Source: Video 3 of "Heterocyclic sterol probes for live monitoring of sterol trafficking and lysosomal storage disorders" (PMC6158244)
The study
The authors make fluorescent sterol-based probes intended to recognise cholesterol, and test in cultured cells how they are taken up and where their signal goes over time. One of them, FP-5, is a pyridine-bearing steroid carrying a green BODIPY dye.

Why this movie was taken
It is the latest of three time-lapse recordings of FP-5 in living U-2 OS cells (human osteosarcoma line); the others cover the pulse itself and 5-10 min after it. Cells were pulsed for 2 min with FP-5 (0.5 µM) complexed with the carrier methyl-β-cyclodextrin, then washed. Single panel, shown in grey: brighter means more FP-5 fluorescence. There is no separate organelle marker. Wide-field OMX DeltaVision microscope, 60x objective, one frame every 10 s. The printed clock runs from 20:00 to 25:00 min, which the legend gives as time after the pulse. The yellow arrow was added by the authors. No scale bar is visible in the frames supplied.

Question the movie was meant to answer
Where in the cells is the FP-5 signal during this interval, and does its distribution change?

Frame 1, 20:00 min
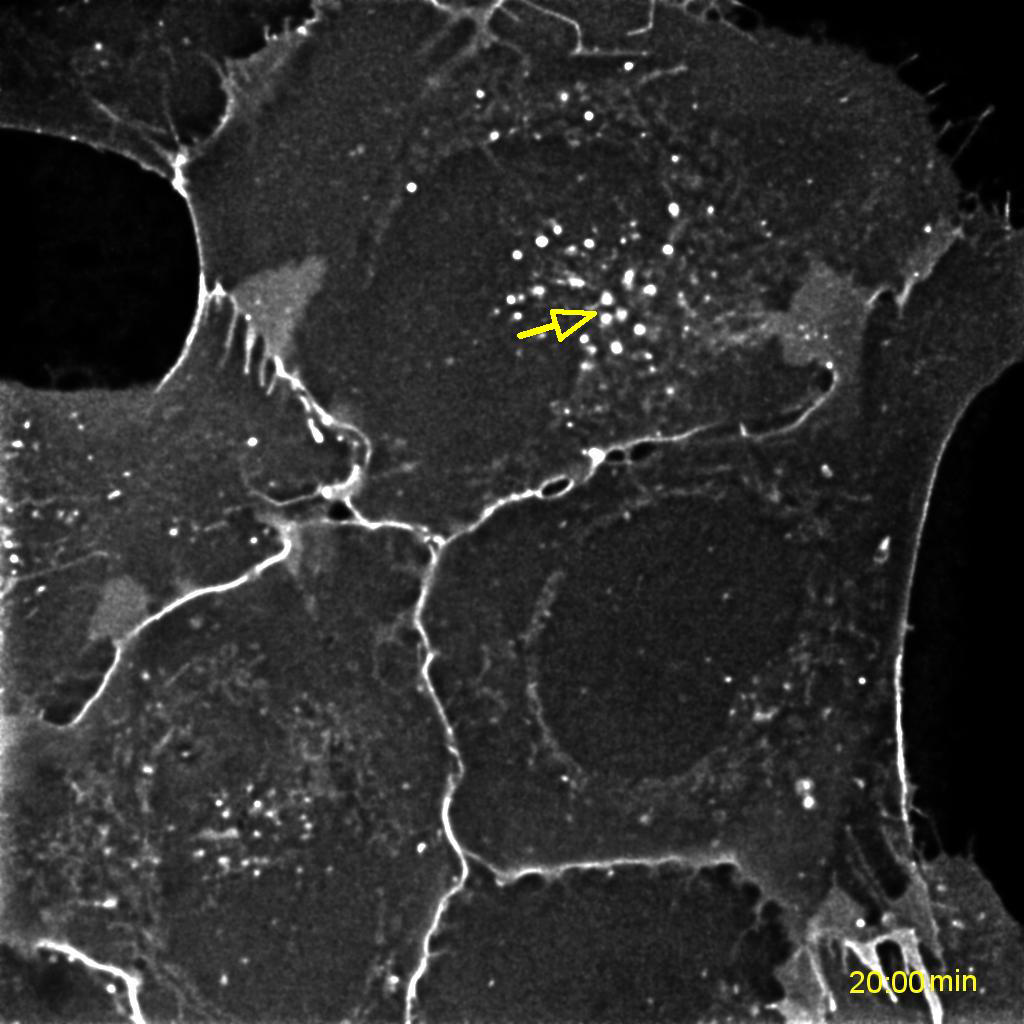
These U-2 OS cells keep most of their cholesterol in the plasma membrane and exchange it with internal organelles by two known routes: endocytic vesicles that feed recycling endosomes and lysosomes, and transfer proteins that move single sterols between membranes, for example to the ER. Cyclodextrin delivered FP-5 to the cell surface during the 2 min pulse, so the movie asks where the probe sits 20 min later and whether it is still moving.

At this point FP-5 occupies both the surface and internal compartments. The plasma membrane still holds much of it, outlining cell borders, filopodia and thin fibres between neighbours. Borders shine partly because two membranes stand edge-on there, and the even grey patches beside them are probably overlapping cell margins, so neither proves sterol enrichment. Inside, the upper cell has gathered FP-5 into round puncta beside the nucleus and partly over or under it (arrow), and the lower-left cell has a similar cluster of smaller ones. The authors' legend calls the arrowed bodies endo/lysosomes, and their position fits. Lipid droplets are unlikely this early: the same probe, later renamed Sterolight, reached lysosomes after an hour or more and droplets only at 24-48 h (PMC9012876). Recycling endosomes remain possible, because this movie has no marker. Fainter threads and rings around the nuclei fit ER and some mitochondria, which that study found labelled early, while the nuclear interiors remain dim. Cells differ in puncta number, although the focal plane may contribute.

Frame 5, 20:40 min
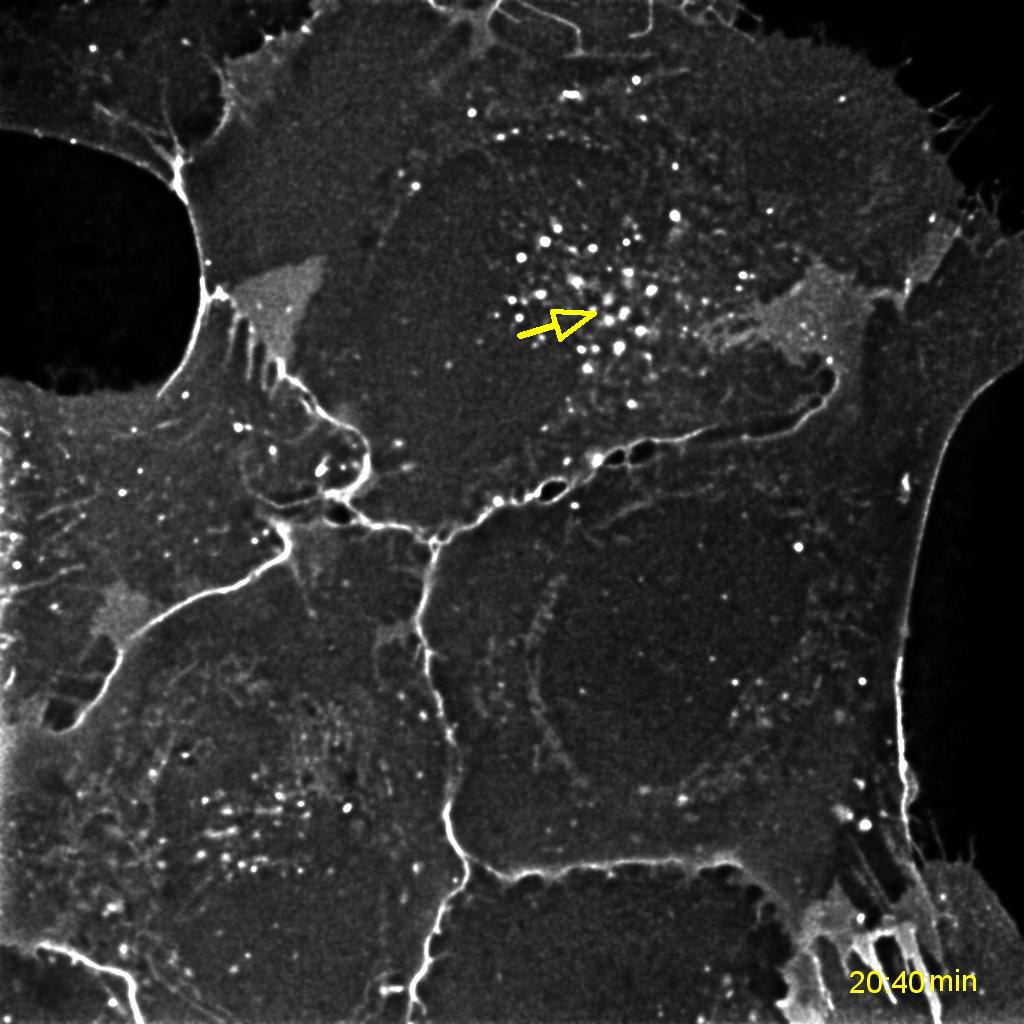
The cells are shuffling FP-5-carrying compartments without visibly shifting the probe between surface and interior over these 40 s. In the upper cell, the larger juxtanuclear puncta at the arrow mostly hold their arrangement and only jitter, whereas puncta nearer its margin, and many in the left-hand neighbour, are rearranged from one 10 s frame to the next. The outer bodies are probably carried along microtubules, while the central ones are crowded or tethered; in other U-2 OS cells, tethering to the ER confines endolysosomes near the nucleus (PMC8316374). Single puncta that appear or vanish may have crossed the focal plane, and the 10 s gaps prevent reliable tracking of most of them.

The left-hand neighbour already keeps large FP-5-rich bodies close to its curved border with the upper cell. An elongated one lies against the border at 20:00, and from 20:10 to 20:40 one or more move about just inside the curve, which could be one carrier or several.

The plasma membrane keeps its strong FP-5 signal. At the right of the upper cell, the grey patch broadens by about 15% and extends finger-like projections inward, supporting the earlier reading of it as a motile overlapping cell margin.

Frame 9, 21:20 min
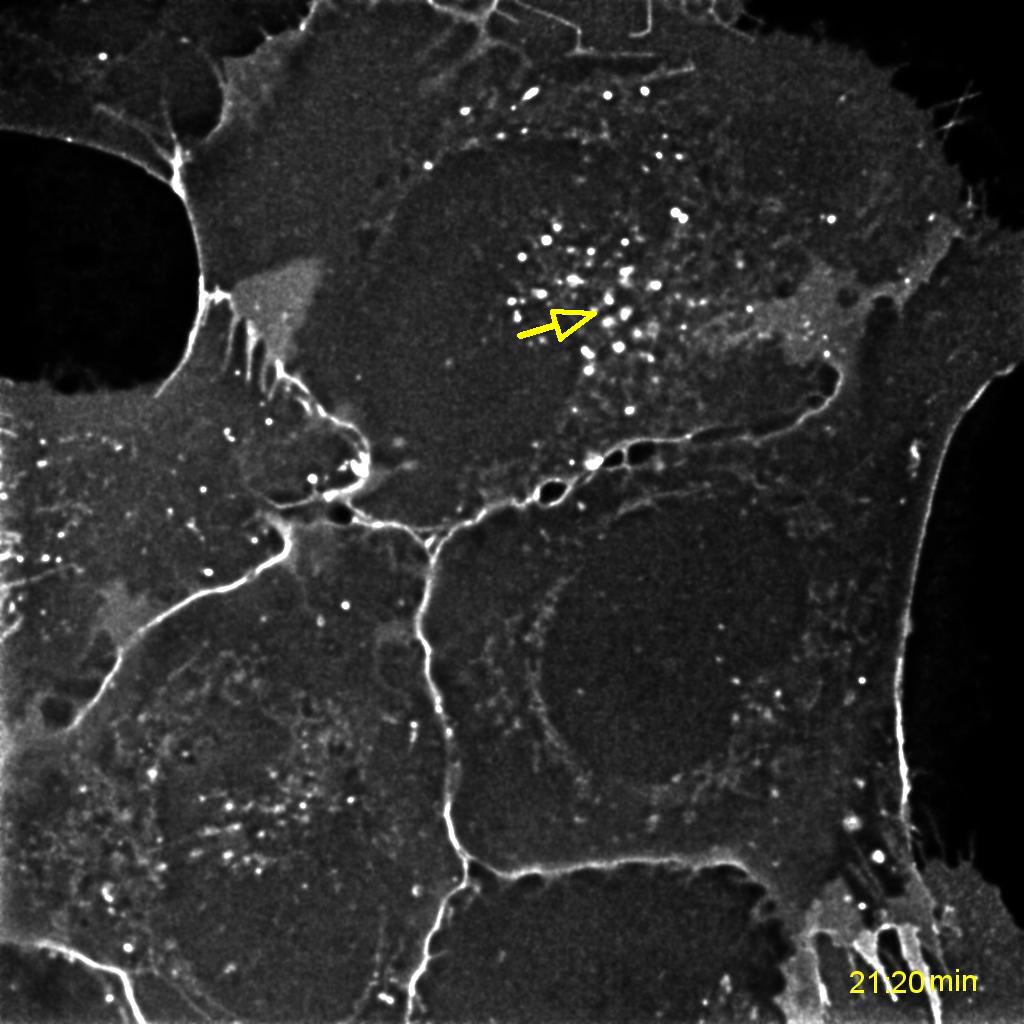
The cells keep moving their FP-5-carrying compartments while the probe shows no clear net shift between surface and interior. The larger puncta at the arrow again hold most of their pattern, which strengthens the idea of a confined juxtanuclear pool, while puncta in the outer cytoplasm keep changing places.

In the left-hand neighbour, some bright compartments come up against the curved border with the upper cell: a short streak touches it at 20:50, and a bright clump lies there by 21:20. This could be vesicles arriving along microtubules, newly formed endocytic carriers or folding membrane; contact alone does not show fusion or release of FP-5.

The overlapping margin right of the upper cell's puncta now thins and opens small gaps, so its earlier spread was probably reversible ruffling. Slight focus drift may account for some of its fading and for single puncta disappearing.

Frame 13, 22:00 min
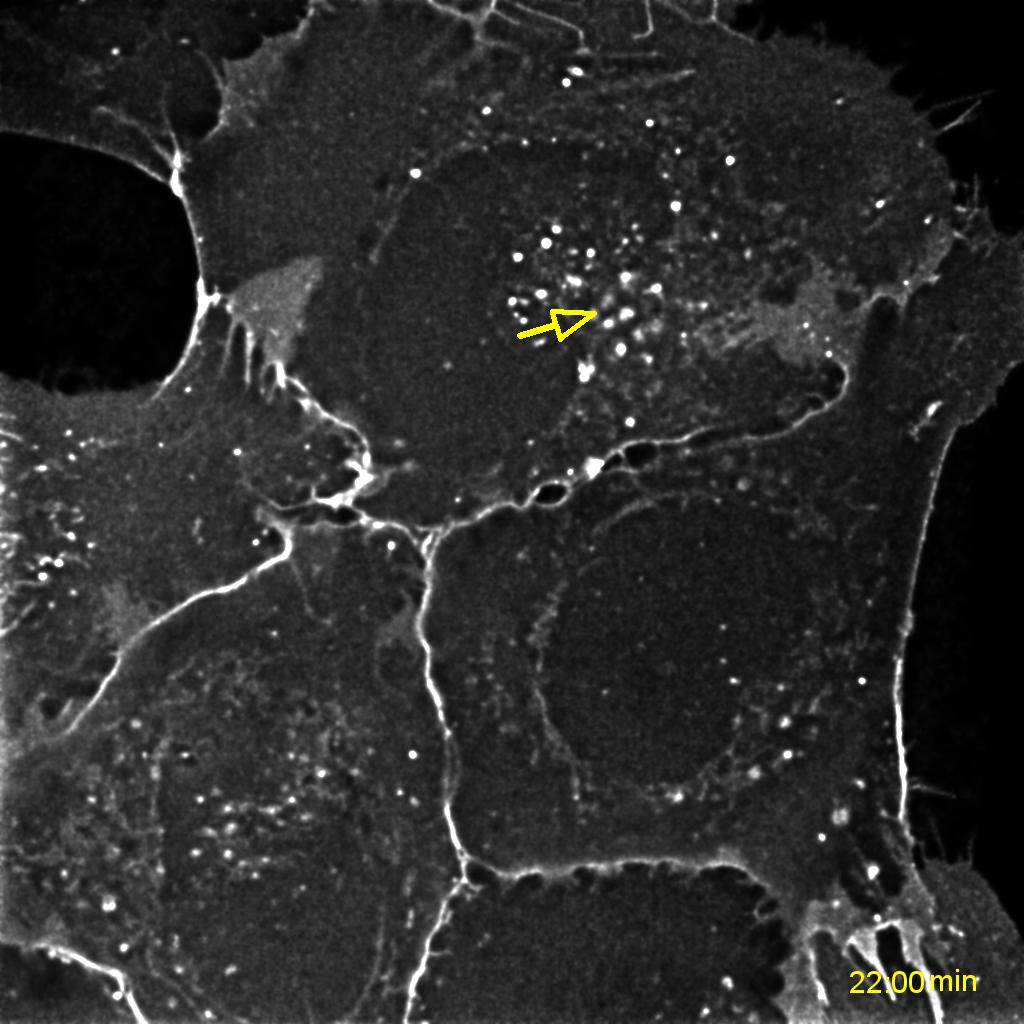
Over these 40 s the cells still split FP-5 between the plasma membrane and internal compartments, with no clear net transfer either way. The upper cell keeps its arrowed juxtanuclear puncta largely in place, although a few at the cluster's lower edge have drawn into a tight clump, perhaps docking or simply lying too close to resolve. Farther out, one bright punctum travels roughly 4 µm toward the cell's free edge by 21:50, if the companion recording's scale applies, and then stops, as transport along microtubules would produce.

In the left-hand neighbour, the bright clump on the curved border persists throughout, which favours a lasting membrane fold or a docked cluster over a brief vesicle visit. A punctum beside it, present until 21:50, is gone by 22:00 as the border there thickens; it may have joined the membrane, but it could also have left focus. Just below, where this cell meets the upper and lower-left cells, a rounded dark opening flattens and draws out into a slit, so the neighbours' margins are probably parting there.

The lower-right cell shows brighter perinuclear puncta from 21:50, and threads on that side of its nucleus sharpen. The rest of the field does not sharpen with them, so compartments may have gathered there or entered the local focal plane; neither requires new uptake.

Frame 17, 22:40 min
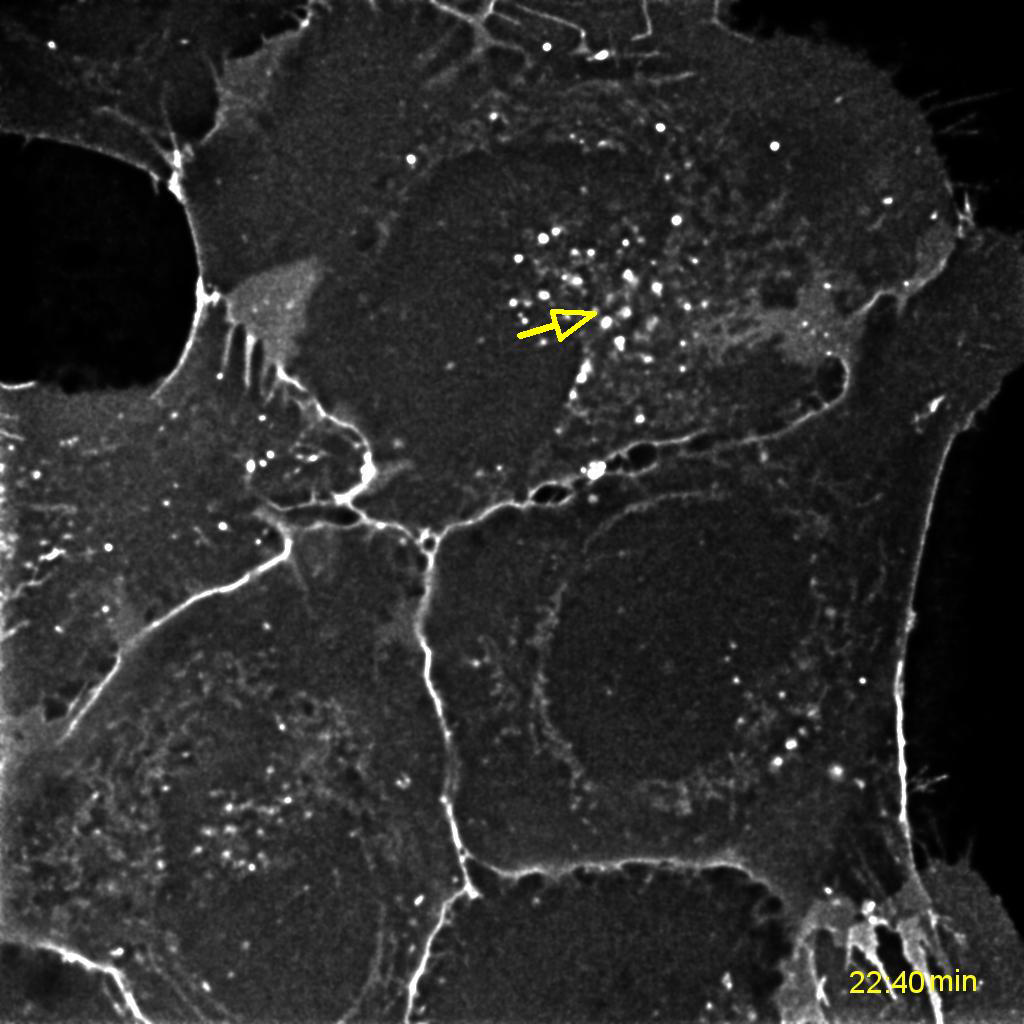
The left-hand neighbour now appears to release FP-5-rich bodies from its border with the upper cell. The bright clump there resolves into separate bodies just inside the curved border by 22:20. These have moved further inward by 22:30, and at 22:40 the border is thinner, with several smaller puncta spread through the adjoining cytoplasm. This weakens my earlier reading of a lasting membrane fold. Docked endosomes dispersing along microtubules, or endocytic carriers pinching off the surface, would both fit; the 10 s gaps leave the identity of the three puncta farthest inward uncertain, and some may have come from elsewhere.

In the upper cell, the tight clump below the arrowed cluster opens into a row along the nuclear edge, so that grouping was transient, while most neighbouring puncta stay put. Local traffic is therefore brisk, yet the plasma membrane and internal compartments both keep substantial FP-5, with no clear cell-wide shift.

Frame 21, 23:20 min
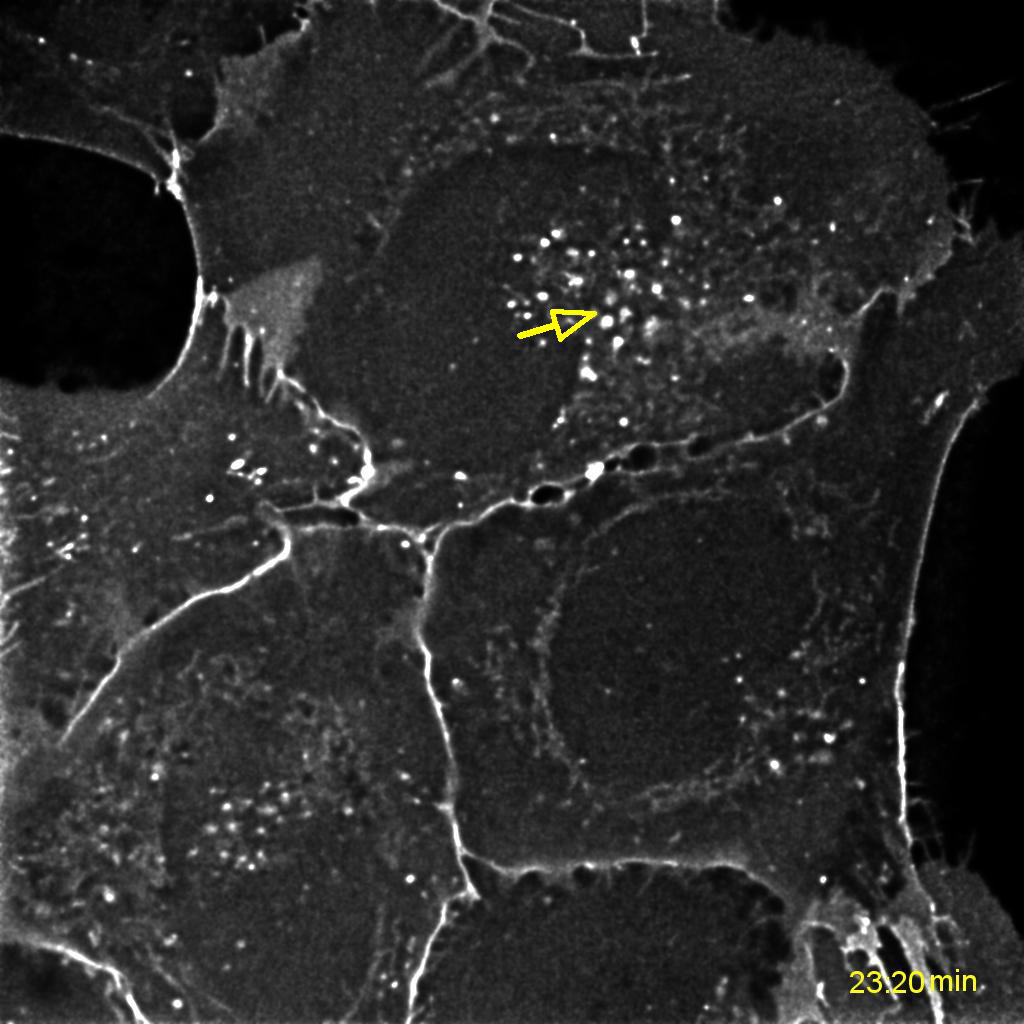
The left-hand neighbour keeps the FP-5-rich bodies near its border with the upper cell in play, but their inward run has nearly stalled. They line up into a row pointing toward the border by 22:50, look like beads on a faint string at 23:10, then bunch into a looser group at 23:20, with the leading body only slightly further inward. Vesicles sharing one microtubule, or a tubular endosome stretching and breaking up, could produce this. The border itself keeps a bright spot throughout, so not all of the probe there left with these bodies, as my last note might imply.

In the upper cell, the row along the nuclear edge closes up again below the arrow while the main cluster holds, consistent with confined jostling. Several isolated outer puncta disappear from their 22:40 positions and others appear elsewhere, through transport or focus. The surface-to-interior balance still shows no clear change.

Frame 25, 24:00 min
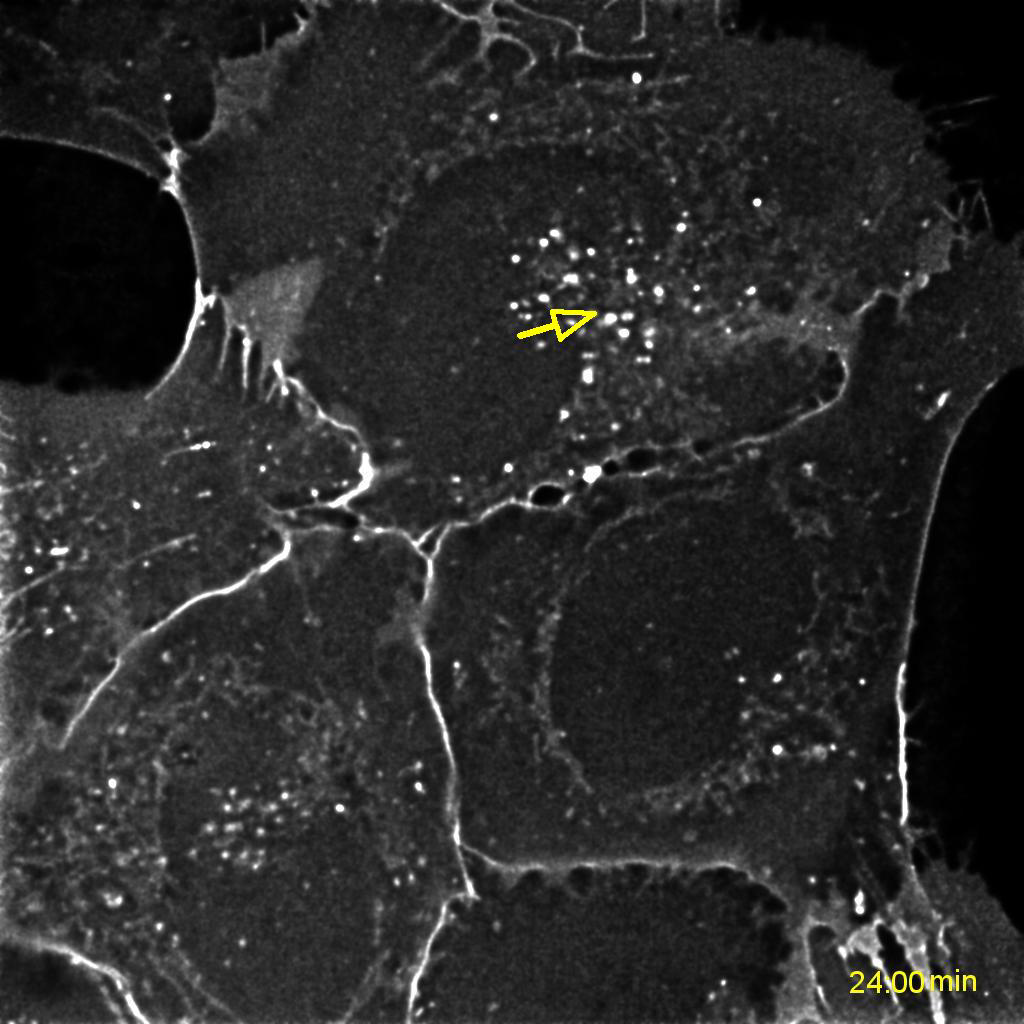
The left-hand neighbour breaks up the loose group of FP-5-rich bodies near its border with the upper cell and appears to send the largest one back out, so the stall I described was only a pause. By 23:30 this oval body and a short chain of smaller ones lie apart. It then heads for the finger-like folds farther up the same border, covering roughly 3-4 µm per 10 s step if the companion recording's scale applies, and reaches them by 23:40-23:50, where it stays at 24:00. Such a pause followed by outward travel fits a motor-driven endosome or lysosome returning to the cell edge; arrival does not show fusion or release of FP-5. The smaller bodies scatter, and from 23:50 a beaded streak lies farther inside the cell. It could be vesicles sharing a track or a tubule, but the 10 s gaps prevent matching these small bodies one to one. Longer threads in the same cell waver, then straighten; they may be tubular endosomes or surface fibres.

The upper cell's arrowed cluster and the lower-left cell's juxtanuclear cluster largely keep their patterns, supporting a confined central pool alongside a mobile peripheral one. The curved border retains its bright spot, and surface and internal membranes still share FP-5 with no clear net shift.

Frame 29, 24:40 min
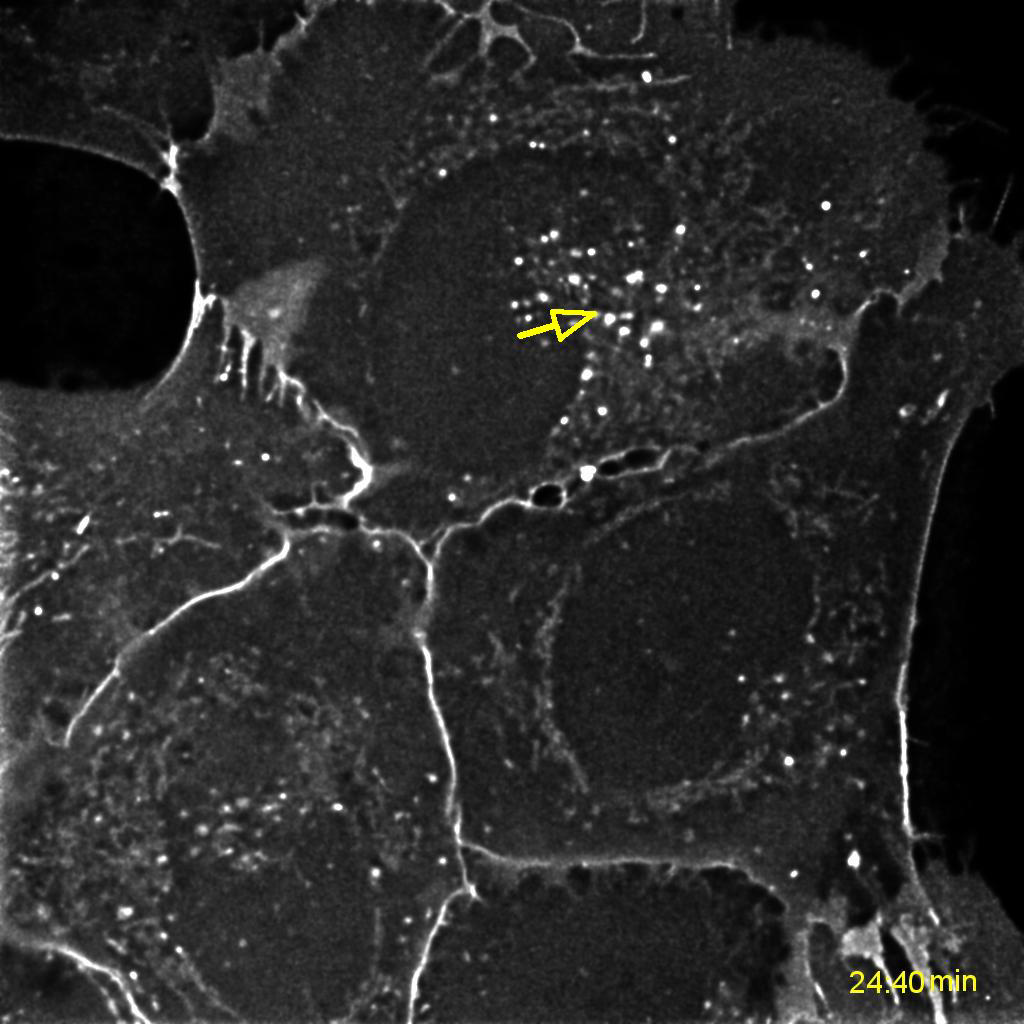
The left-hand neighbour now appears to move its large FP-5-rich body past the finger-like folds and into the grey patch beyond them. The body lies inside the patch at 24:10, slightly farther on at 24:20, and then stops, while a second, smaller body remains at the folds until at least 24:10. A compartment running straight on into the patch supports the reading of that patch as this cell's own thin margin lying over or under the upper cell. Passage into the upper cell is possible but less likely, and the 10 s gaps leave some doubt that it is the same body.

The beaded streak farther inside fades to a single bead with a tail at 24:10. A tilted streak nearer the folds at 24:20 and beads among them at 24:30 suggest that it also moved outward. One of the straight threads gives way to an arch by 24:10, which is wavy with a small side branch at 24:40. That flexibility favours an internal tubule, perhaps a tubular endosome, over a taut surface fibre.

In the upper cell, the arrowed cluster keeps most of its pattern, while a bright isolated punctum moves toward the free edge, stalls between 24:10 and 24:20, sidesteps and moves on, as a vesicle making short microtubule-based runs would. The lower-left cell's cluster dims by 24:40 but largely keeps its arrangement, so focus is the likelier cause. The curved border looks lumpy at 24:20 but compact again afterwards, without detectable release.

